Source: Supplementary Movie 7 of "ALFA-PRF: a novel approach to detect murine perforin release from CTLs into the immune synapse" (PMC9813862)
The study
The authors put a short ALFA-tag on the amino-terminus of mouse perforin, the pore-forming protein of cytotoxic T cells, and test a fluorescent nanobody against the tag as a live-imaging reagent.

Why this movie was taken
Most experiments used T cells lacking their own perforin (Prf1-/-.OT1). Here the cells are live CD8 T cells from Bl/6.OT1 mice, which still have endogenous perforin, transduced with ALFA-tagged wild-type perforin and Lifeact-mScarlet. They settle on glass coated with anti-CD3/CD28, an activating surface that stands in for a target cell. Red: Lifeact-mScarlet (actin). Green: anti-ALFA Atto 488 nanobody, present in the medium. Single merged panel, TIRF (only the layer next to the glass), refocused by hand on red before each image. First image about 3 min after adding cells; one frame every 5 min, clock 00:00 to 45:00 (min:s). Scale bar 10 µm.

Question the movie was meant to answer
In cells that also have their own perforin, does the green nanobody signal change over time on the activating surface, and if so where relative to the actin?

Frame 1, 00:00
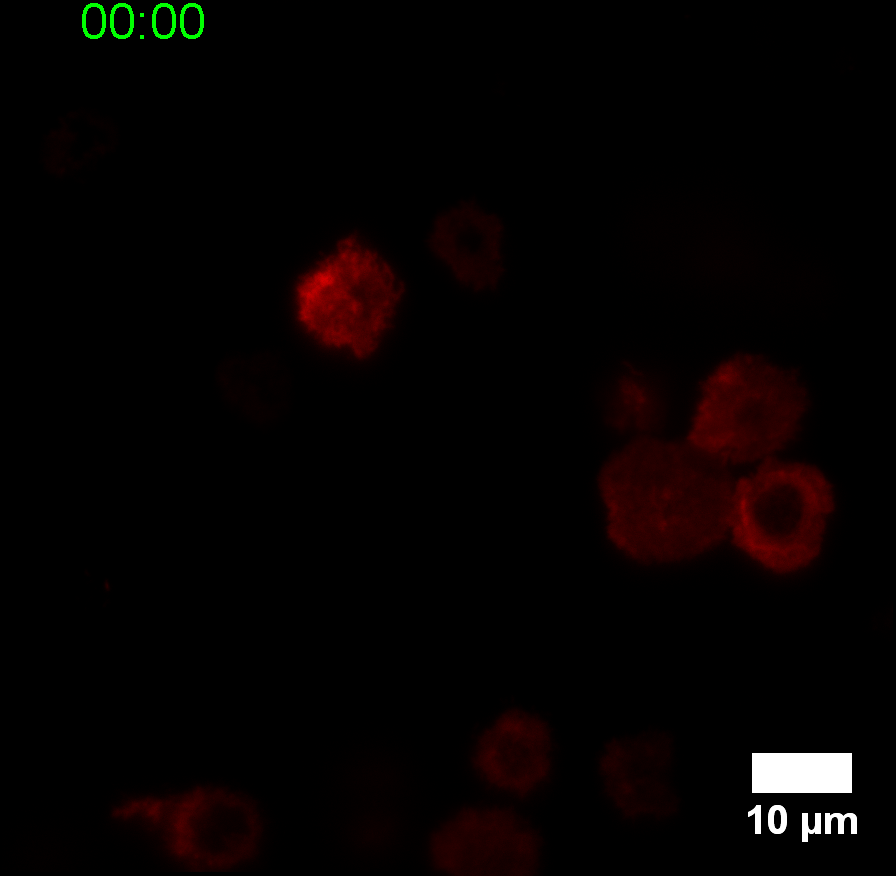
These CD8 T cells are treating the anti-CD3/CD28 glass as a target cell. In killer T cells generally, receptor triggering spreads the cell, drives actin into a peripheral ring, and brings lytic granules to the cleared centre, where they fuse and release perforin and granzymes. Here the cells carry ALFA-tagged perforin alongside their own untagged perforin, which the nanobody cannot see. Because the nanobody is in the medium and should not cross intact membrane, it should bind only tagged perforin that has become exposed, by secretion or, less interestingly, by membrane rupture. The experiment asks whether that exposure occurs despite endogenous perforin, and where relative to actin.

About 3 min after plating, the cells have already made contact and are at different stages of organising their actin. Lifeact forms a ring around an actin-poor centre in one cell of the cluster and in several dimmer cells, whereas other footprints, roughly 10–13 µm wide, remain filled with actin. One ringed cell also has a lateral extension, perhaps a uropod. Brightness differences between cells probably reflect mainly Lifeact expression and closeness of contact. No nanobody signal is visible in any footprint, so there is no detectable exposed ALFA-perforin yet; the tagged protein is probably still enclosed in granules.

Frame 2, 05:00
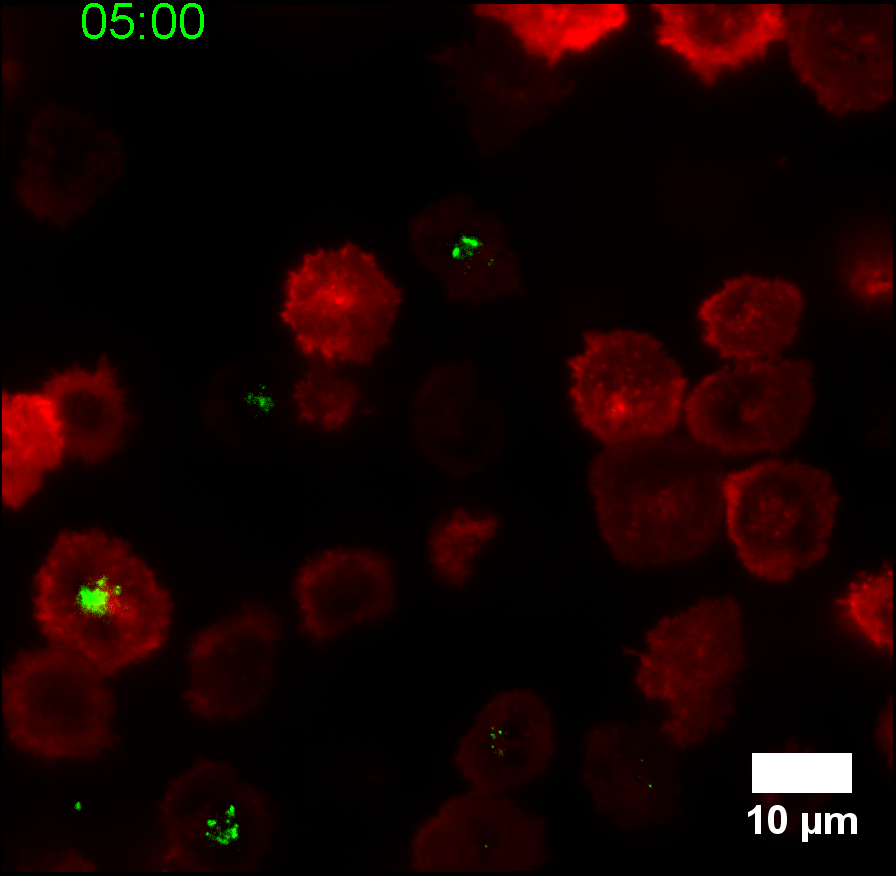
Several T cells have begun exposing ALFA-perforin at the activating surface, most likely by fusing granules with the contact membrane, so endogenous perforin does not prevent release of the tagged form. Nanobody now marks compact clusters of puncta inside the actin periphery, often off-centre. This local pattern fits directed secretion better than rupture, which would probably stain more of the footprint. Three of the positive cells already had actin-poor centres at 00:00, consistent with clearance preceding release, although 5 min sampling misses the fusions themselves. The brightest positive cell was absent from the contact layer at 00:00, so it attached, spread and exposed perforin within one interval; some actin lies beside its nanobody patch.

One small deposit near the lower left, about 1 µm across, lies outside any visible Lifeact footprint. It may belong to a cell with little Lifeact, or be debris or material left on the glass.

An open centre is not sufficient: the strongly ringed cell in the cluster has refilled its centre with actin yet shows no nanobody. It may carry little tagged perforin or not have degranulated. Many other cells, including new arrivals, also remain negative.

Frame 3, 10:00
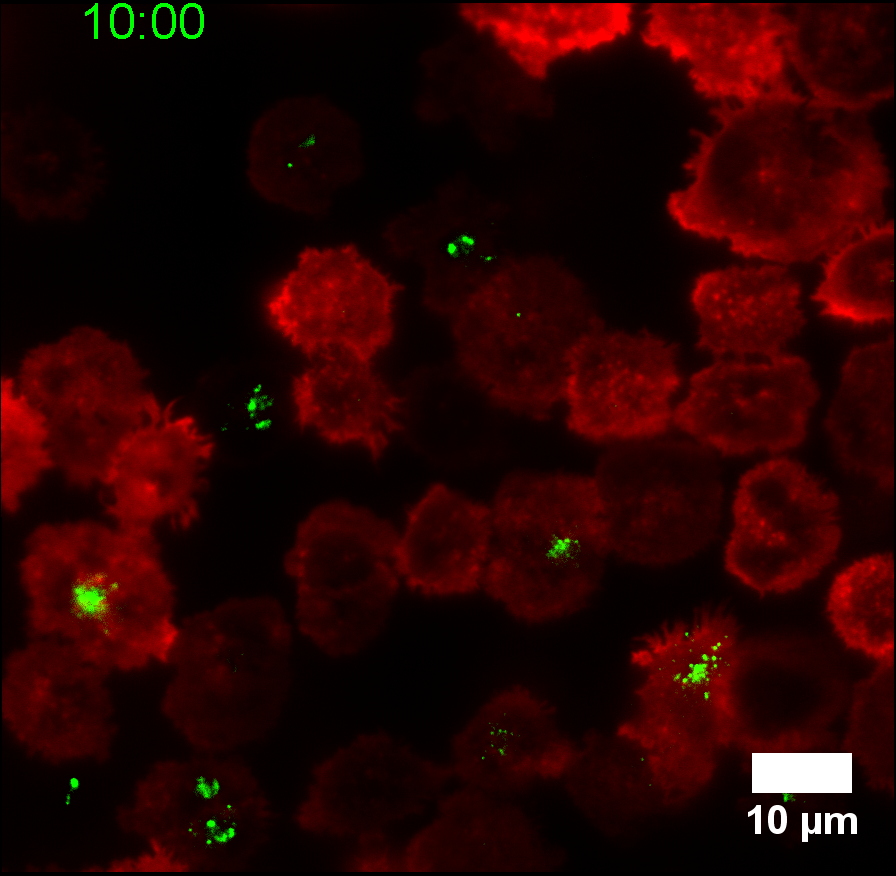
ALFA-perforin exposure is spreading to more T cells and growing in some that had already released, so secretion is staggered from cell to cell. A newly attached cell in the middle of the field already has a central nanobody patch, and another new arrival has a few puncta, so contact and exposure again fit within one interval. One earlier positive cell has gained a second cluster about 4.5 µm from its first, probably from further granule fusion at another site.

Older patches largely stay in place, suggesting that exposed perforin is retained at the membrane or on the glass rather than quickly diffusing away.

The spiky cell that was negative at 05:00 now shows scattered puncta over an actin-filled footprint. Broad central clearance therefore need not be visible at sampling; release may use smaller or transient gaps, as natural killer cells do when they degranulate through small low-density spots in a continuous actin network (PMC3172191). Conversely, a newly spread cell about 20 µm wide has an actin-poor interior but no nanobody, and the strongly ringed cluster cell remains negative.

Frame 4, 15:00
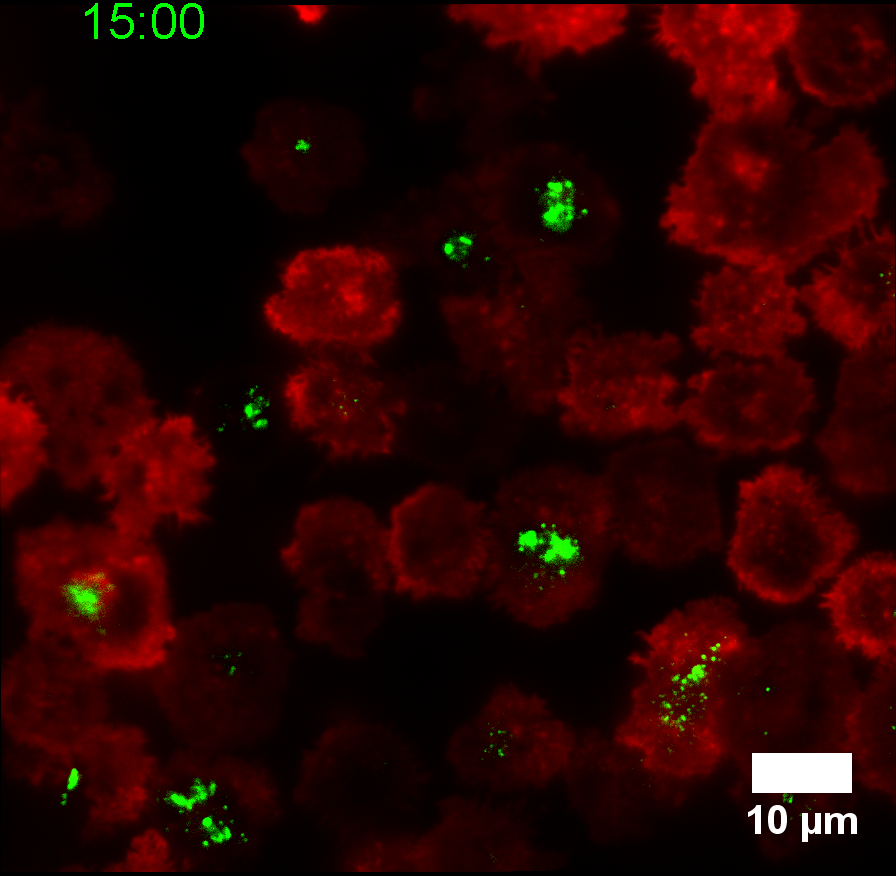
ALFA-perforin exposure is still building, both in newly contacting T cells and in cells already secreting. A very dim Lifeact cell in the upper middle was absent from the contact layer at 10:00 and already has a nanobody patch about 5–6 µm long, central in its footprint. Some cells therefore release a large amount within five minutes of contact.

The mid-field cell has gained a second cluster beside its first, the lower-left cell's upper cluster has widened, and the spiky cell's puncta now reach further across its footprint. Added foci beside persisting ones suggest repeated granule fusion, although exposed perforin could also spread sideways or bind more nanobody.

The brightest early cell shows no such growth: its patch is dimmer and more diffuse, and a new actin-poor area has opened beside it rather than beneath it. Bleaching, focus or perforin loss could explain the dimming. Two other cells have cleared their centres without detectable nanobody, so clearance and release remain only loosely coupled.

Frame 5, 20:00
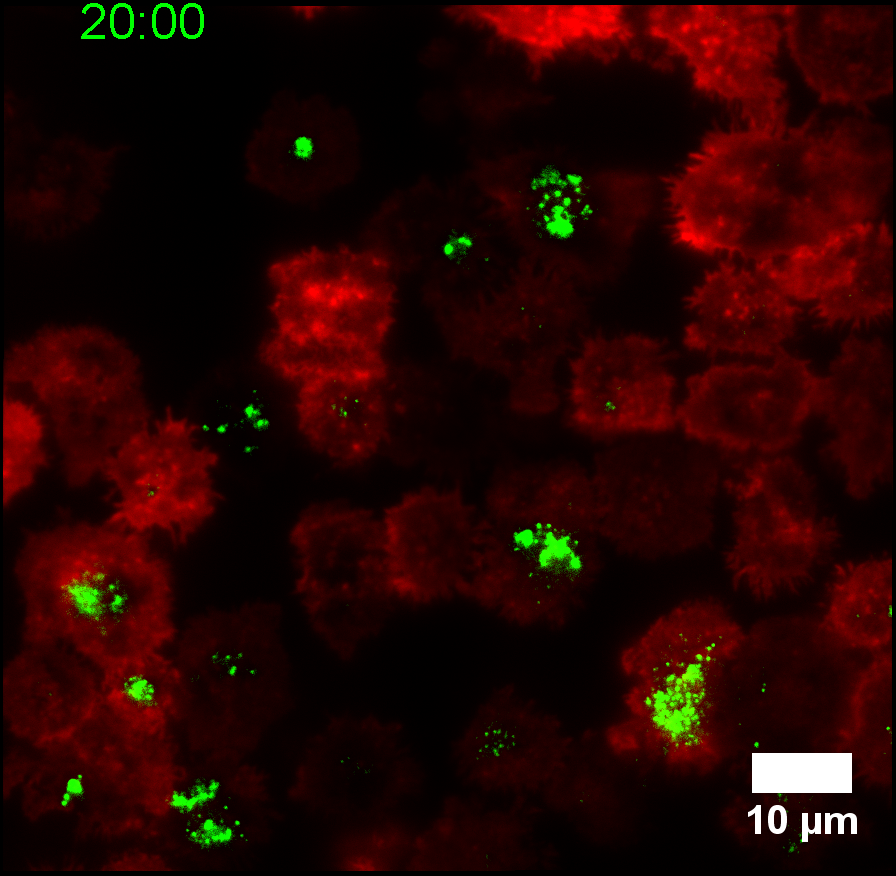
Perforin secretion is now diverging: some T cells are releasing much more while others remain negative. The spiky cell changed most, its scattered puncta becoming a dense field about 9 µm long over one side of its footprint, with more than three times the earlier signal. Adding that much within five minutes suggests a burst of granule fusions, although nanobody may also still be binding earlier deposits. The isolated upper-left cell's small central spot has also roughly tripled, over a spot of weak actin. A compact cluster has appeared just below the brightest early cell, and a few actin-filled cells show faint first or strengthening puncta.

The brightest early cell has resumed exposure, with new puncta in or beside the gap that was actin-poor at 15:00. The gap has narrowed but is still partly open, so exposure appeared at a site where actin was already low, which supports local clearance opening a site for fusion. The renewed growth also argues that this cell had not exhausted its granules at 15:00.

Yet the open-centred cell at the right has lost its ring and refilled without detectable nanobody, so clearance alone still does not predict release. In the dim upper-middle cell, the patch now resolves into separate puncta, perhaps through sideways spread or additional fusions.

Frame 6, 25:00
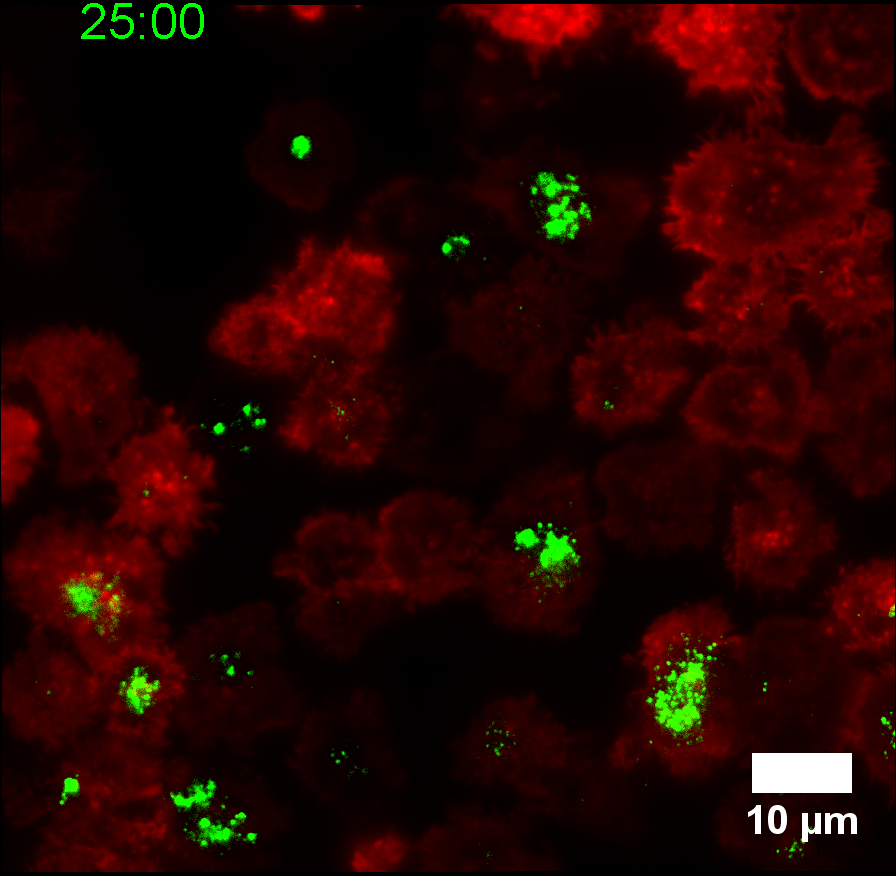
Perforin exposure is slowing in the spiky and mid-field cells and continuing elsewhere. The spiky cell's burst has nearly levelled off and the mid-field cell's clusters barely change, perhaps because their ready granules are spent or signalling has waned. The dim upper-middle cell, by contrast, adds about a third to an already large deposit. The compact cluster below the brightest early cell has widened to about 4–5 µm inside a now clearer actin rim, consistent with more fusions at one protected site. The lower-left cell's lower cluster has extended sideways, and a dim lower-middle cell's puncta have strengthened.

In the brightest early cell, the gap has closed: bright actin spots now lie among the newer puncta, which have become softer and more spread without losing total signal. Actin therefore recovered after the deposit appeared there. In cytotoxic T cells in general, such actin recovery accompanies the end of granule secretion (PMC7890359). Persisting nanobody beneath recovered actin probably marks earlier deposits.

The bright cluster has put out a lobe to one side, with its own actin outline. Its interior is largely filled with actin apart from a small dim patch, and no nanobody lies there.

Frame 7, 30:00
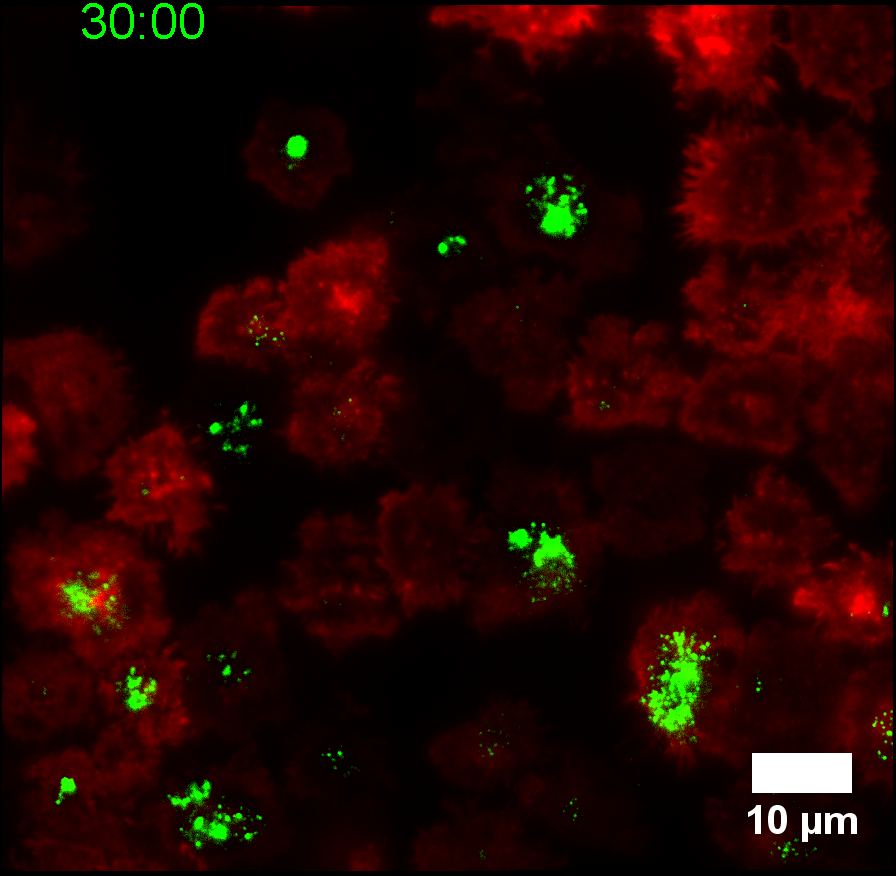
Perforin release has now reached the bright cluster: the lobe that was nanobody-negative at 25:00 now exposes a group of puncta about 3–4 µm across in its interior. These lie over actin about as dense as the rest of the lobe, some 4 µm from its small actin-poor patch, so a broad clearing was not visible at the release site at either sampling. Smaller or brief gaps may have served, as in natural killer cells (PMC3172191). The neighbouring bright body, whose actin has become denser centrally, remains negative, and the lobe, with its own actin outline, is probably a separate cell.

Elsewhere, exposure grows modestly. The spiky cell's deposit increases again by about a fifth, so its release had paused rather than ended. The isolated upper-left cell's patch is larger with small satellites, the dim cell below the cluster has added puncta, and a few faint puncta appear in the lower middle. The mid-field cell has more puncta trailing from its main patch, through new fusions or spreading.

The brightest early cell's deposit holds steady around persistent actin, with no clear gain or loss. Several cells at the right remodel their actin with little or no nanobody gain, so release still depends on more than clearance.

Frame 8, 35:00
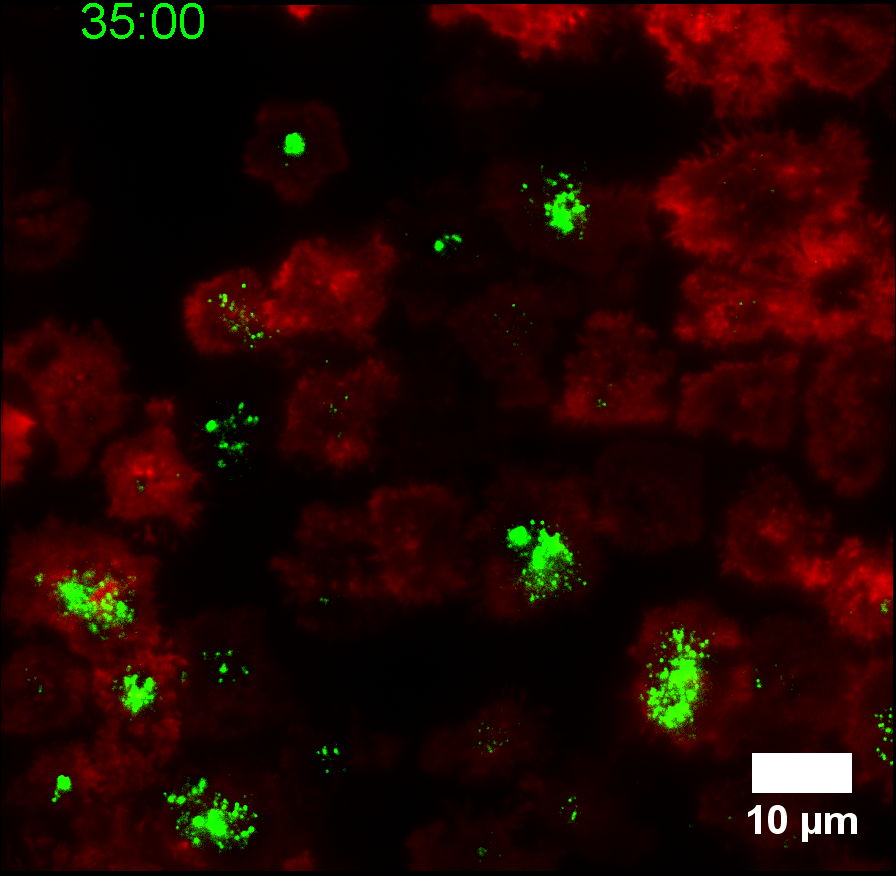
Perforin exposure has picked up again in selected cells. The clearest gain is in the brightest early cell: its deposit nearly doubles, with larger puncta reaching further to both sides of the central actin. A second round of granule fusion probably explains the rise, although slightly sharper focus could contribute. The mid-field and lower-left cells' deposits each grow by about a third, whereas the spiky cell's stays near its plateau and the dim upper-middle cell's falls by about a quarter. Neighbouring T cells on the same surface are thus at different stages of release and loss.

The lobe of the bright cluster continues releasing, its puncta now spanning about 6–7 µm, while the neighbouring body remains negative. The dim cell right of centre has gained scattered puncta, and the large spread cell at upper right, until now essentially negative, shows a few faint ones.

Next to it, actin has opened a gap about 5 µm wide with almost no nanobody, making it another test of whether clearance leads to release.

Exposure is not always lasting: a small group of puncta near the lower right edge has largely vanished. Actin signal at that contact is little changed, so wholesale detachment is less likely than endocytosis, local lifting or perforin loss.

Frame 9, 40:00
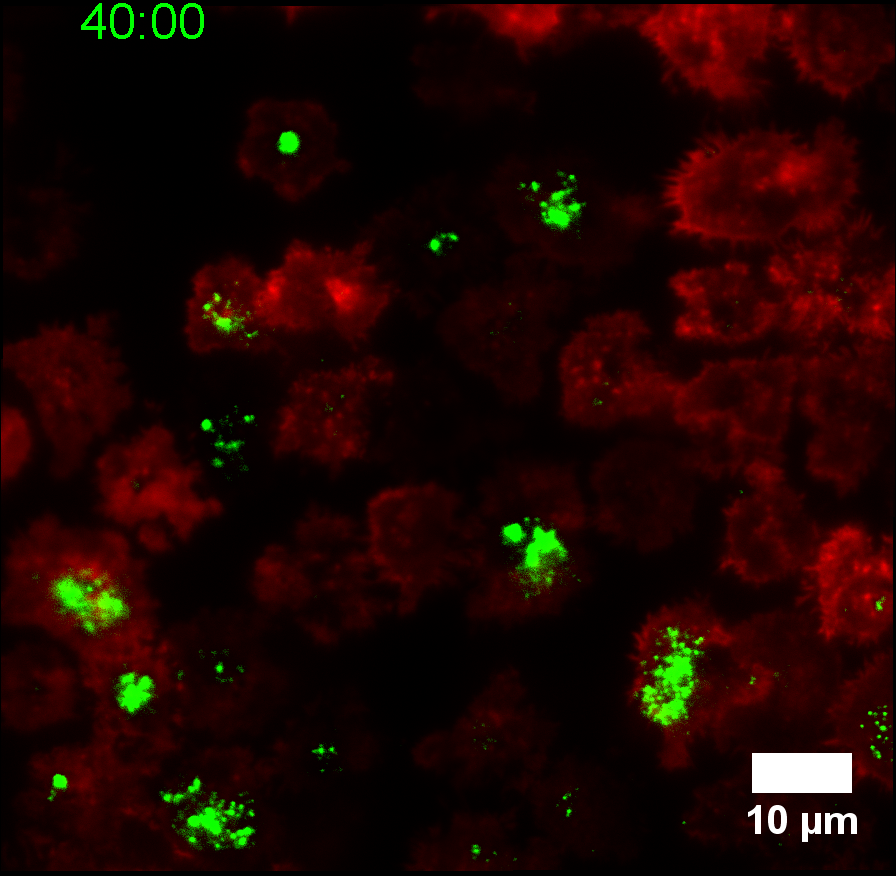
Perforin exposure has largely levelled off across the field, but the bright cluster's lobe is still releasing: its signal nearly doubles as its puncta form a denser group, probably through local fusion and clustering. The adjoining body, with a stronger actin focus, remains negative. Most of the heaviest secretors keep their deposits without clear growth, the mid-field and spiky cells dip slightly, and faint puncta in several weak cells fade, including the large spread cell at upper right. Fewer granules are probably fusing, but several deposits also look softer, so focus contributes to the apparent losses. The brightest early cell's puncta are less distinct, yet it keeps all the signal gained at 35:00 despite the softer focus, which supports renewed fusion there.

The actin gap at the right that served as a test has mostly refilled, and a few very faint puncta now lie around its former site. This fits clearance, slight release and actin recovery, but the signal is too weak to settle it.

Its left neighbour has opened its interior without gaining nanobody, and the cell nearer the centre has gathered actin into foci around a small clearing, also without gain.

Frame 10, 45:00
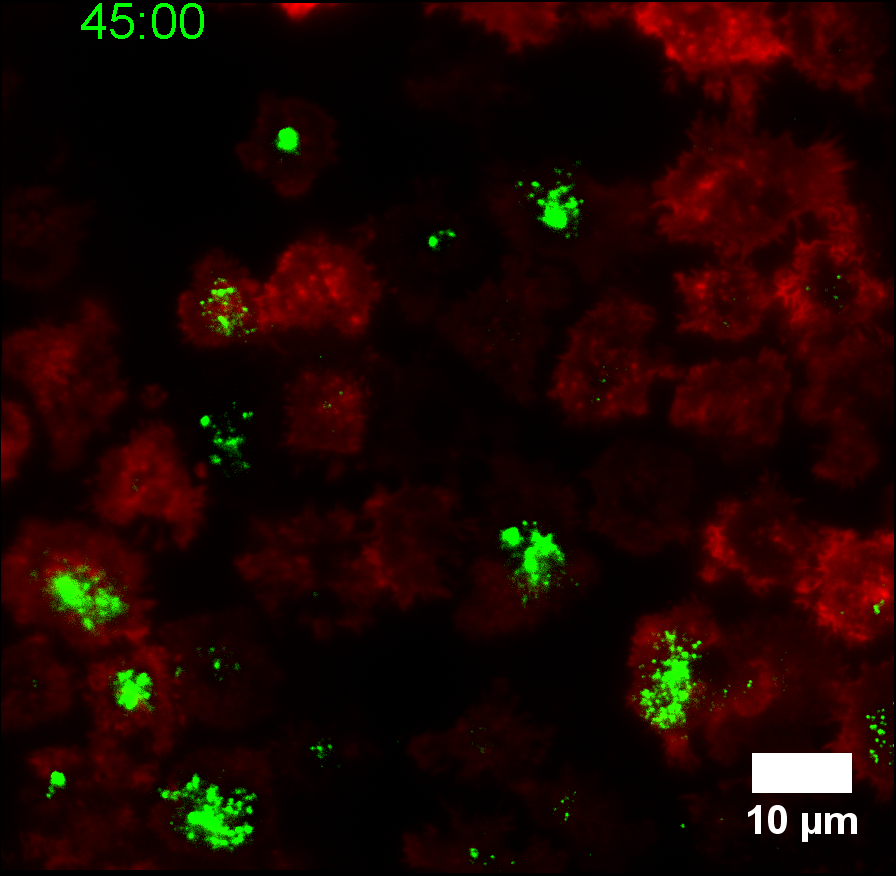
Perforin exposure is near a plateau across the field while actin keeps remodelling, with one clear exception: the lower-left cell's deposit grows by more than a third, filling in between its clusters. Some T cells therefore can still expose more perforin 45 minutes into the recording. The other heavy secretors' deposits hold their positions with little growth or slight loss, as expected if most releasable granules are spent or signalling has waned, and if exposed perforin is retained.

The right-hand test cell now has an actin-poor centre about 5 µm wide inside a bright rim, with a handful of clearer nanobody puncta within it. This strengthens the case for slight release at a cleared site, though reopening may partly have uncovered earlier deposits or improved their focus. Its left neighbour has partly refilled, with only a trace of signal. Lower at the right, the cell that was strongly ringed at 00:00 has cleared its centre again, still without nanobody. The bright cluster's negative body has dispersed its actin focus, still without exposure, while its lobe's puncta have spread apart again, so the gathering at 40:00 was transient.

Over 45 minutes, then, cells with endogenous perforin also expose the tagged form, mostly within the first 20–25 minutes, almost always inside the actin periphery where a footprint is visible, and very unevenly between cells.

